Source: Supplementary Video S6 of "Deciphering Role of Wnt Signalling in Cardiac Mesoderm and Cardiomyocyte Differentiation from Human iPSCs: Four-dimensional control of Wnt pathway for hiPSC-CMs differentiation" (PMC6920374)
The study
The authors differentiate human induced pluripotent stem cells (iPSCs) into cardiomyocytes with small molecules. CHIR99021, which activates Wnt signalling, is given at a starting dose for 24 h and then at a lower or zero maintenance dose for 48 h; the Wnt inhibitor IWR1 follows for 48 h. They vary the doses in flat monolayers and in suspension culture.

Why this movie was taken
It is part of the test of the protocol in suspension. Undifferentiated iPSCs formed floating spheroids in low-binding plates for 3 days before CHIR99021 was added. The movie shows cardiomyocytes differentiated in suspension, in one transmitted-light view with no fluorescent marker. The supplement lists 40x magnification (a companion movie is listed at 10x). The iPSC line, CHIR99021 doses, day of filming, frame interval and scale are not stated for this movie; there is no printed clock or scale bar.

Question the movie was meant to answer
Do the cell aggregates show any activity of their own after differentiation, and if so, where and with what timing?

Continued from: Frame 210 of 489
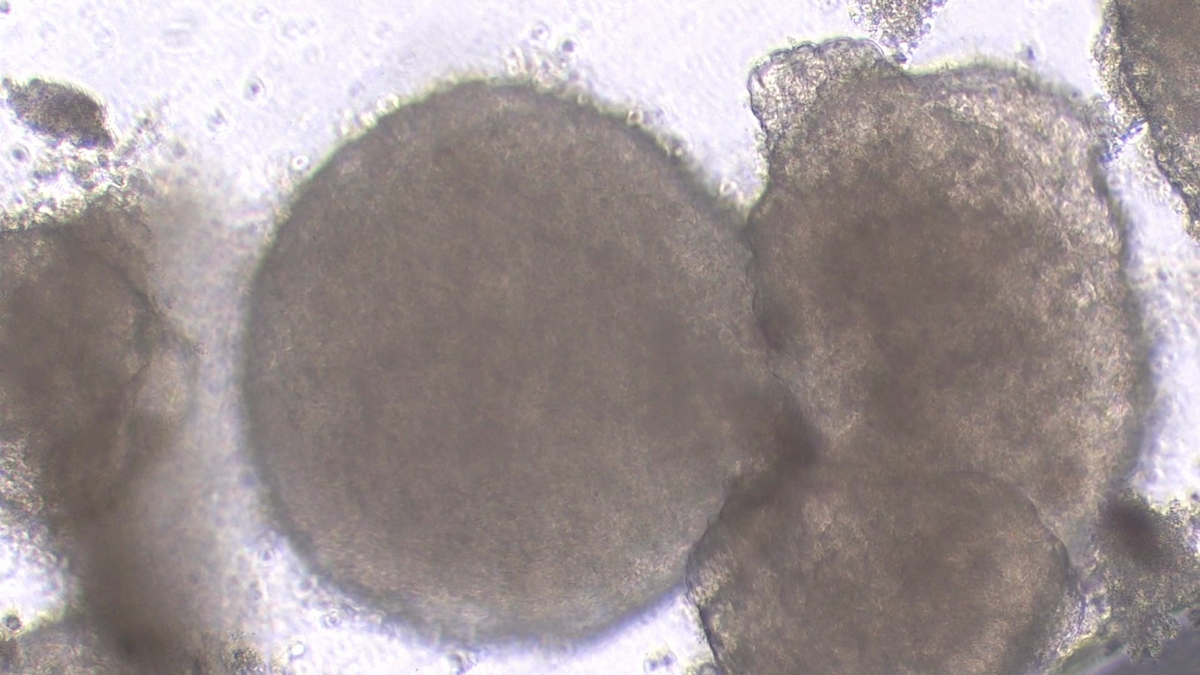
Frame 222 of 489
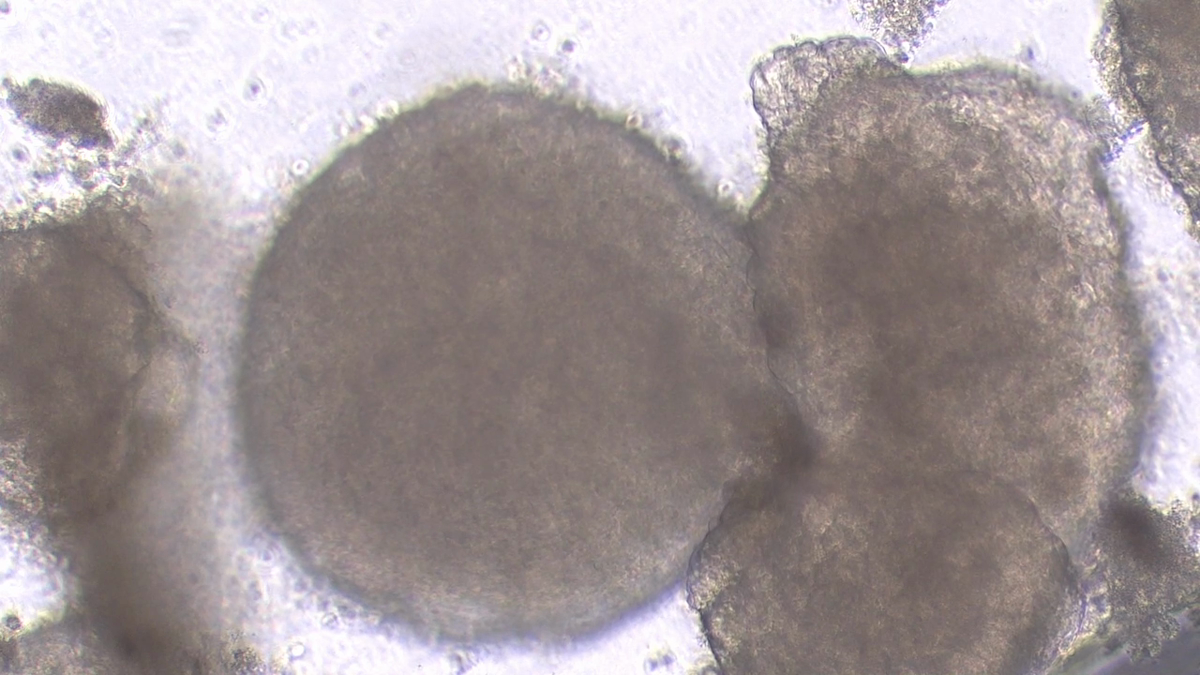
The round spheroid deforms again, a third repeat of the sequence seen in frames 11–23 and 109–121. Its crown sinks and its free flank bulges steadily through the whole interval, with no hold before 222. Loose cells in the open medium beside it stay put. Successive repeats are about 100 frames apart, as expected if one pacemaking group of cardiomyocytes sets a slow, regular rhythm.

The flank's outward movement trails the partner's stroke by about ten frames. The partner is not still in between: its upper and far margins keep sinking to about frame 219, and by 222 its bud and upper margin are starting back up. Mechanical forcing through the contact therefore remains possible. However, nothing touches the crown, and the spheroid loses height as it gains width, which a sideways push would not do. Its own cells are probably shortening after delayed conduction across a weakly coupled junction; conduction is slow in cultures of pure stem cell-derived cardiomyocytes [PMC9031673].

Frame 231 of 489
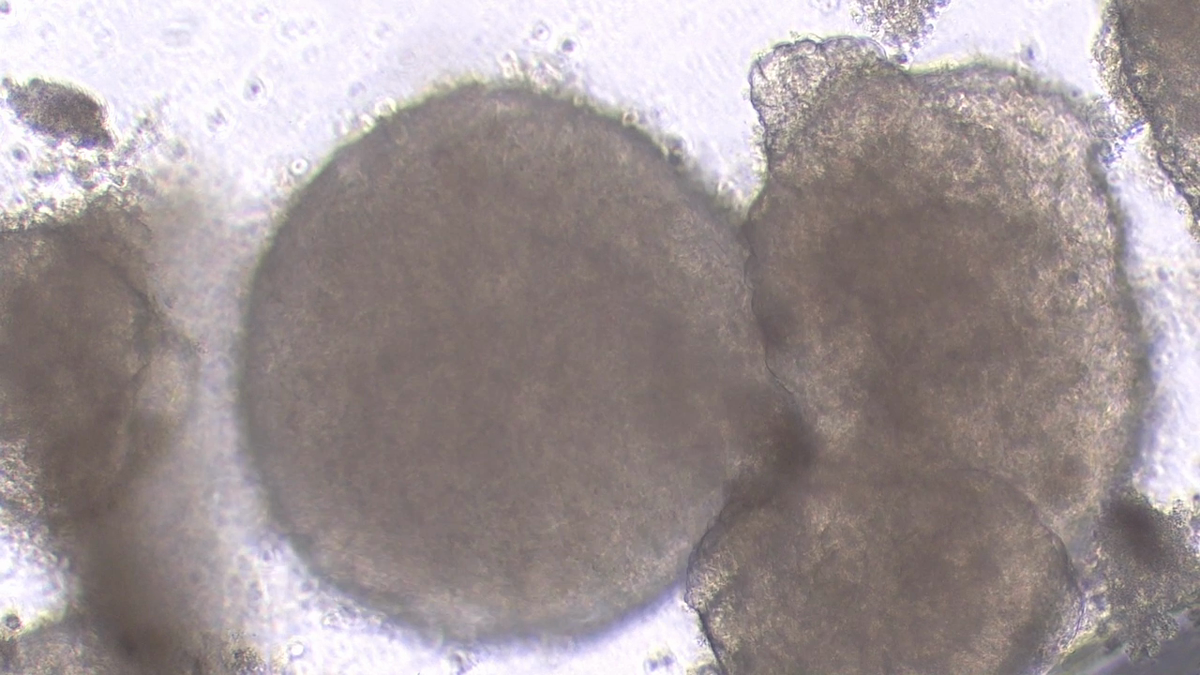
The lobed partner relaxes, probably as its cardiomyocytes clear calcium together. Its bud and upper margin spring up between about frames 222 and 226, pause, and take a second, smaller step up by 231. The round spheroid keeps bulging while the partner makes its first step. Its free flank and crown reach their furthest at about frames 225–227, the flank having moved out by about 1.4% of the spheroid's width. By 231 both are part-way back.

The same two-step release appeared at frames 21–33 and 121–133, so three releases about 100 frames apart support a regular rhythm. The spheroid peaking as its partner lets go weakens the idea that it is simply held out by a push. A later contraction of its own fits better, and the partner's second step coincides with the spheroid's recovery, so some force probably passes through the contact. Beyond the partner, another aggregate shifts by a small amount. It touches the partner through a bridge of loose cells and may be pulled.

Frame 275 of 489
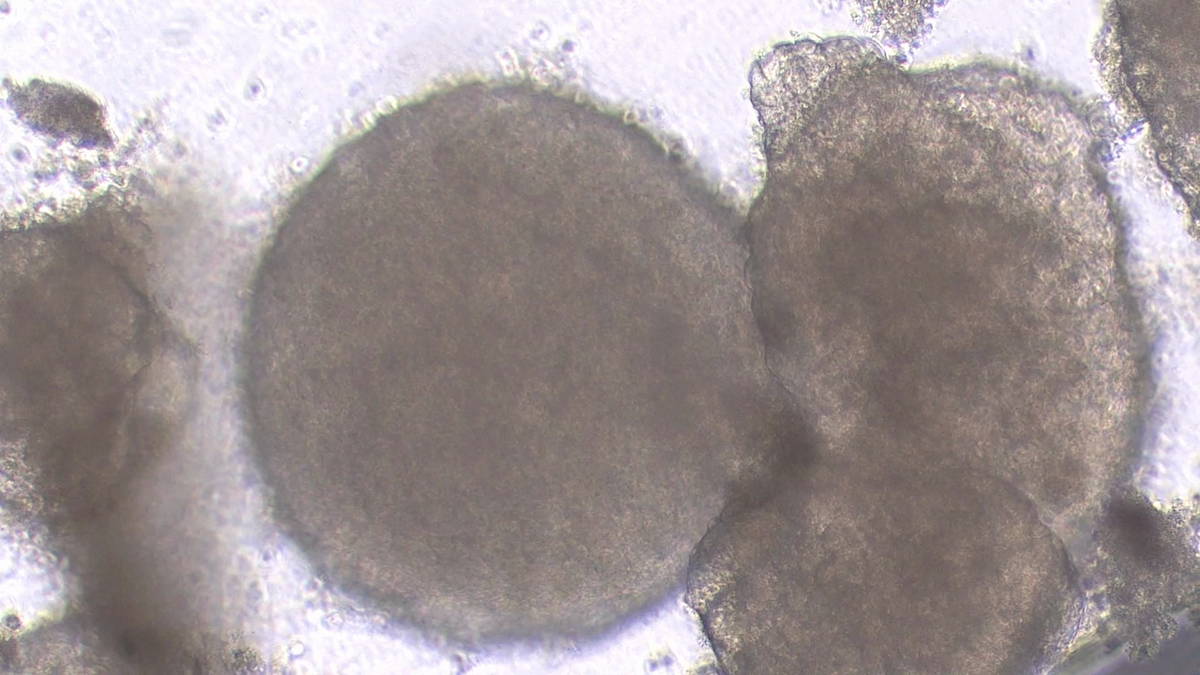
The round spheroid finishes its return and then rests with its partner, a third pass through the long quiet state. Its free flank and crown are mostly back by about frame 242, and the rest is slow settling. A fast return that tapers fits elastic tissue after calcium has been cleared and cross-bridges have detached. The partner is still from about frame 238.

The aggregate across the gap beats again in this rest. It starts near frame 240, is fully displaced at about 252 and has nearly recovered by 270. Its strokes remain about 77 frames apart, and this one falls well after the pair's contraction, whereas at frame 87 it came just before. Such sliding phase is what separate pacemakers produce. The aggregate beyond the lobed partner also stays displaced until about frame 250 and then returns, long after the partner has settled, so that movement is not simply passive. If the pair's 100-frame period is real, the partner should stroke again around frames 295–310.

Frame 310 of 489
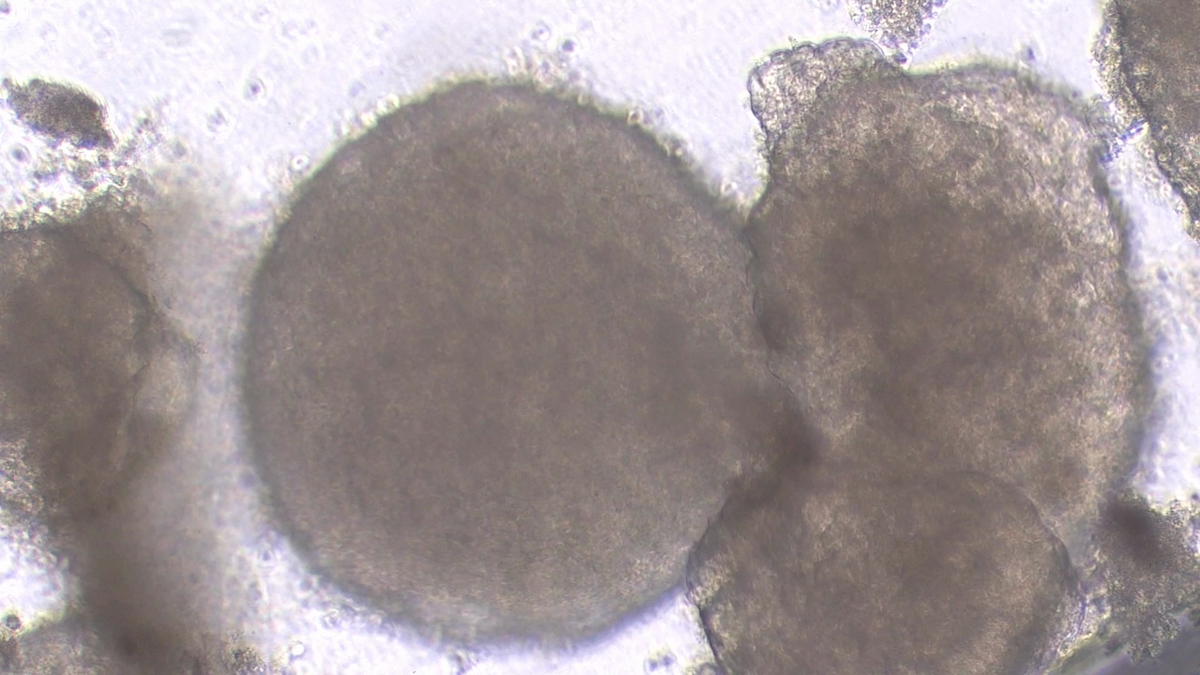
The lobed partner contracts again inside the window the last cycle predicted, so its cardiomyocytes are probably being triggered by a regular, self-generated pacemaker. Its tissue holds still through about frame 298. By 304 the bud and the lower lobe's edge have been drawn toward each other by about 2%, while the upper margin rises briefly. By 310 that margin has sunk slightly below its resting position, the far side is descending, and the lower lobe's edge has slid most of the way back.

The previous stroke began at about 199 and this one at about 300, so the interval is close to 101 frames. A long quiet phase ending in a fast, repeatable stroke fits slow depolarisation to threshold, then calcium release and sarcomere shortening spread through gap junctions. It is hard to explain by rolling or drift.

The round spheroid's free flank has moved out only slightly. If its delayed deformation is part of the cycle, its crown should sink and its flank bulge over the next fifteen frames or so. The aggregate across the gap is at rest.

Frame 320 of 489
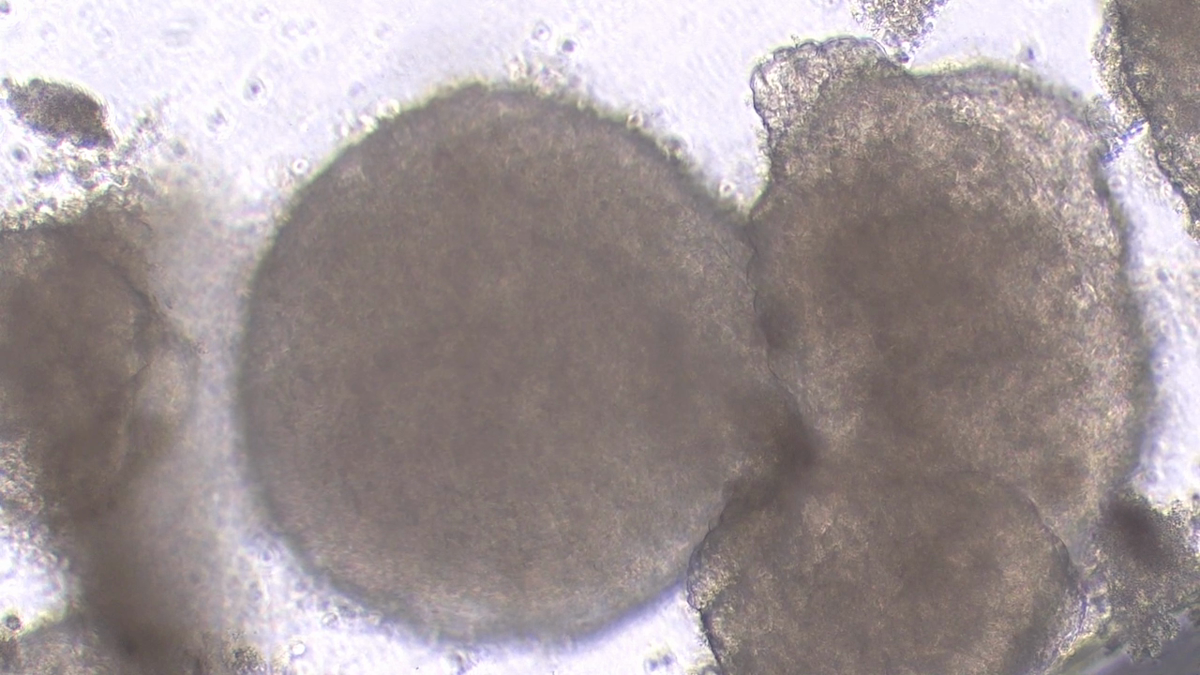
The round spheroid makes its delayed deformation on schedule, so it belongs to the recurring beat and probably reflects a group of its own cardiomyocytes shortening. Its crown sinks and its free flank bulges progressively from 310 to 320, with no hold, while loose cells in the open medium beside it stay put. Losing height while gaining width is what nearly incompressible tissue does when cells shorten along one axis.

The flank again trails the partner's stroke by roughly ten frames. A fixed lag over several cycles fits slow conduction across a weakly coupled contact, because two separate pacemakers should drift apart. The partner continues to move as well: its upper and far margins sink to their lowest at about 318–320 and its bud then starts back. Pulling or pushing through the contact therefore remains possible. Across the gap, the separate aggregate begins its next beat near the end of the interval, about 77 frames after its last, just as the pair is near peak deformation.

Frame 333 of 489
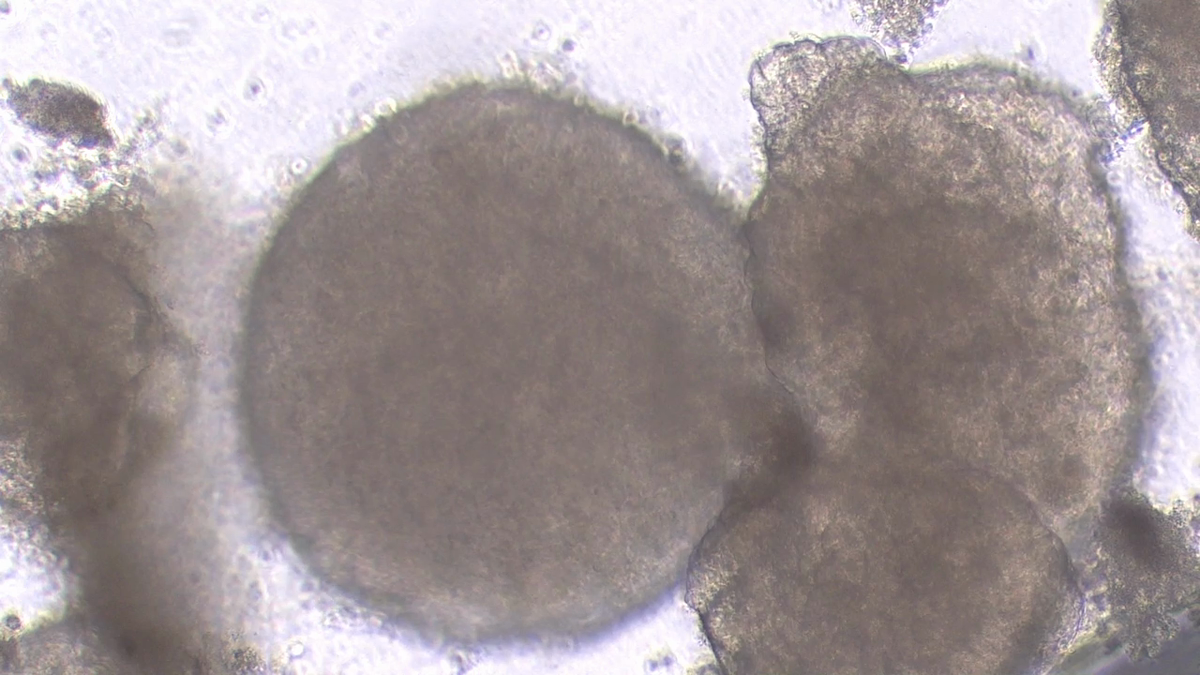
The lobed partner relaxes again, about 100 frames after its last release, so the cycle still fits cardiomyocytes paced by a regular, self-generated rhythm. Its bud and upper margin spring up between about frames 320 and 325, pause, then settle nearly to rest by 333. From onset to recovery the partner was active for roughly 30 frames, probably until calcium was cleared and elastic tissue recoiled.

The round spheroid bulges furthest at about frame 326, as the partner's first release ends, and is half-way back by 333. It therefore trails its partner by about ten frames at onset and about eight at release. A similar delay at both ends fits a beat of similar length excited later, though slow elastic recoil could add to it.

The aggregate across the gap moves the other way in its cycle, reaching full displacement at about 333 while the pair recovers. Shared fluid or hidden contacts would not easily give opposite phases here after different phases in earlier cycles, so it is probably paced separately.

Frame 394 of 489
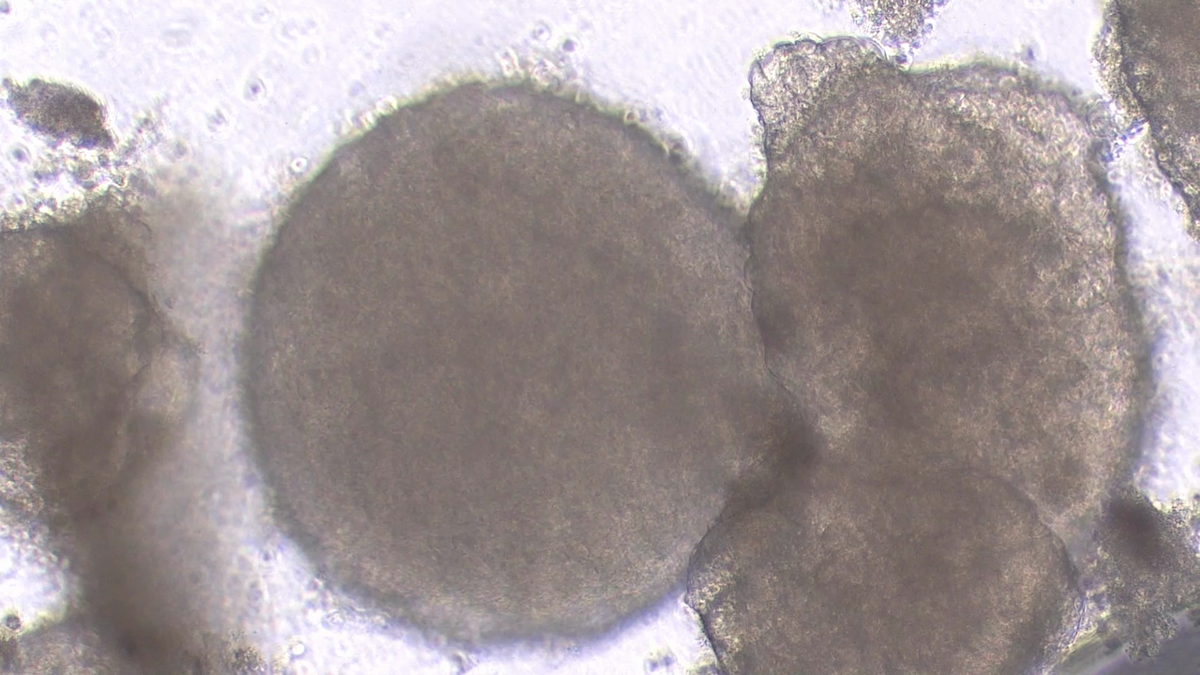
The round spheroid completes its return and then rests, a fourth pass through the long quiet state in which its cardiomyocytes are probably relaxed, with calcium low and cross-bridges detached. Its free flank draws in most of the remaining way by about frame 343, then settles slowly. The lobed partner hardly changes through 394.

Much of the spheroid's recovery comes after the partner has settled. That fits delayed excitation with its own relaxation, though slow viscoelastic settling after the partner lets go would look similar. The aggregate across the gap recovers over about frames 337–350 and then rests too, so for once all of them are quiet together.

The pair's quiet state lasts about twice as long as its active one, as in earlier cycles, which fits slow pacemaker depolarisation setting the interval. Voltage and calcium are not visible here. If the rhythms hold, the partner should stroke again at about frame 400, and the aggregate across the gap at about 397.

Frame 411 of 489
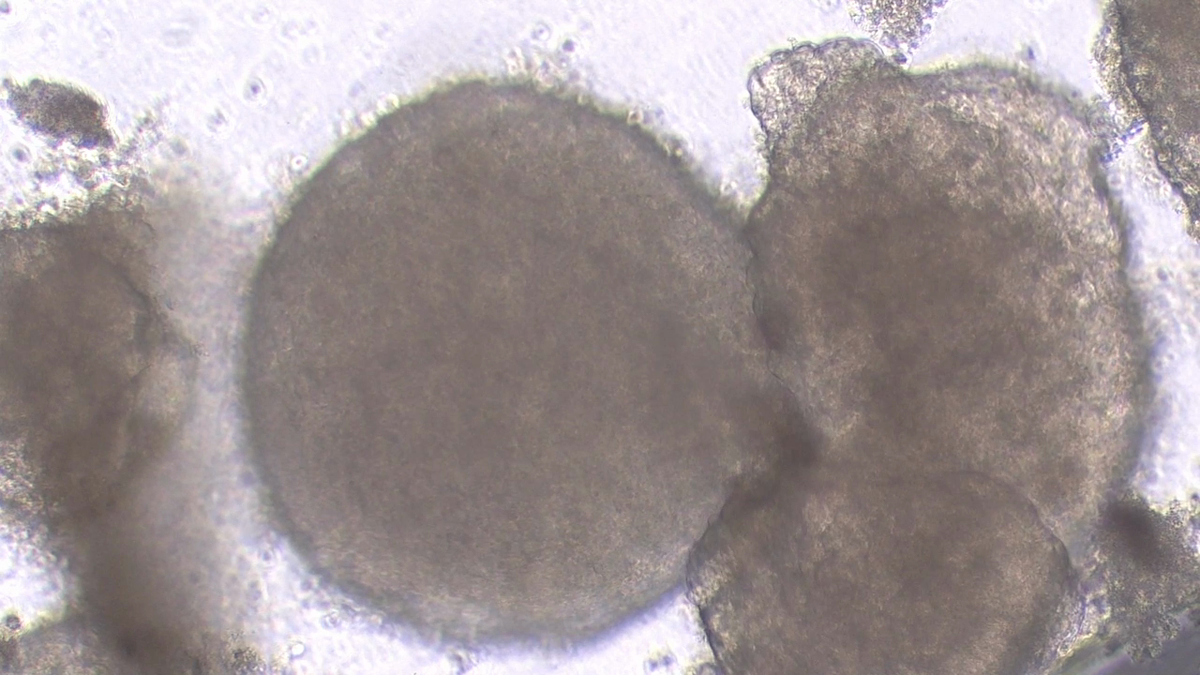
The lobed partner contracts again at the predicted time, so its cardiomyocytes are probably following one regular, self-generated pacemaker. Its tissue is still to about frame 399. By 406 the bud and the lower lobe's edge have been drawn together by about 2% while the upper margin rises briefly. By 411 the margin has sunk slightly below rest and the lower lobe is half-way back. The onset is about 101 frames after the last.

Full shortening within about six frames fits rapid activation through gap junctions. The frame interval is not stated. If filming was at 25–30 frames per second, the cycle would be 3–4 seconds, slower than the 0.78–1.92 Hz reported for beating human iPSC embryoid bodies [PMC6773847].

The round spheroid's flank has only begun to bulge. The aggregate across the gap starts at about frame 398, almost together with the partner. In the previous cycle it started about 20 frames later, so this coincidence is probably two unequal rhythms passing through step, and not coupling.

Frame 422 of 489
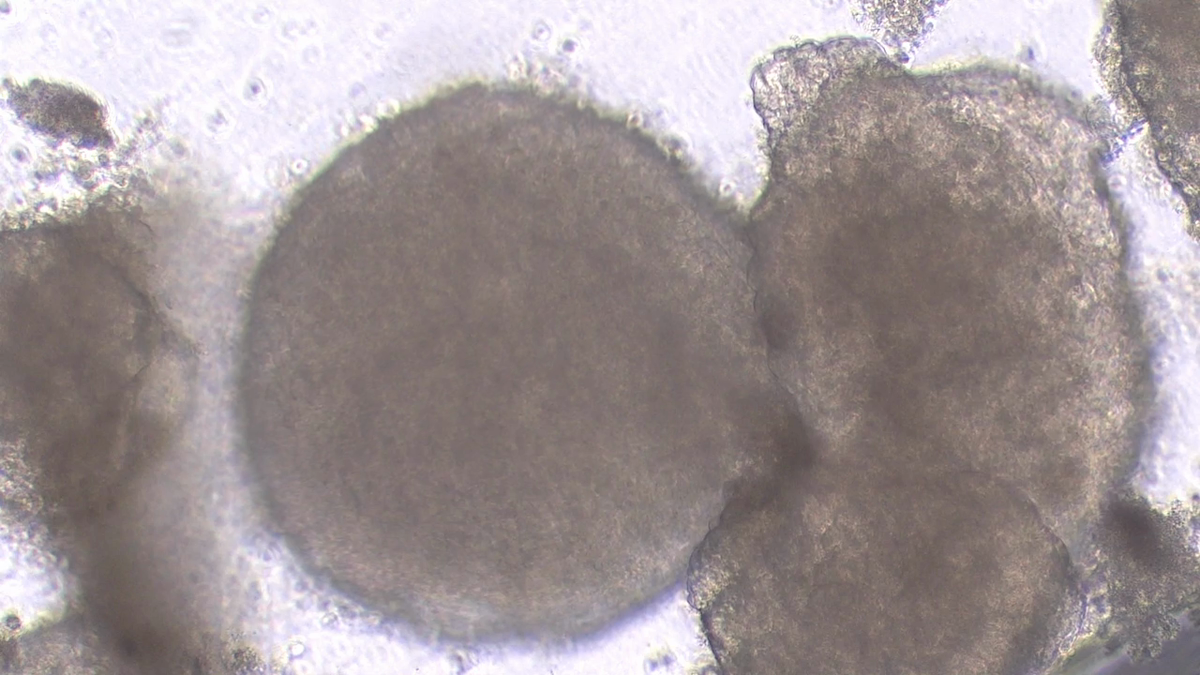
The round spheroid makes its delayed deformation again, which strengthens the case that some of its own cardiomyocytes shorten after the lobed partner's. Its crown sinks and its free flank bulges progressively through the interval, still growing at 422, while loose cells in the open medium beside it stay put.

This is the fifth such deformation, roughly 100 frames after the last and again about ten frames behind the partner's stroke. Two independent pacemakers would probably have drifted apart by now. The aggregate across the gap shows exactly such drift: it began this beat almost with the partner and is already recovering, whereas in earlier cycles it was far out of phase. The touching bodies are therefore more likely linked, perhaps by slow conduction through a few gap junctions at their contact, or by mechanical pull, which can synchronise cardiac spheroids without direct contact [PMC8313529]. The partner's upper and far margins keep sinking to about frame 421. Without a voltage or calcium signal, these routes cannot be separated.

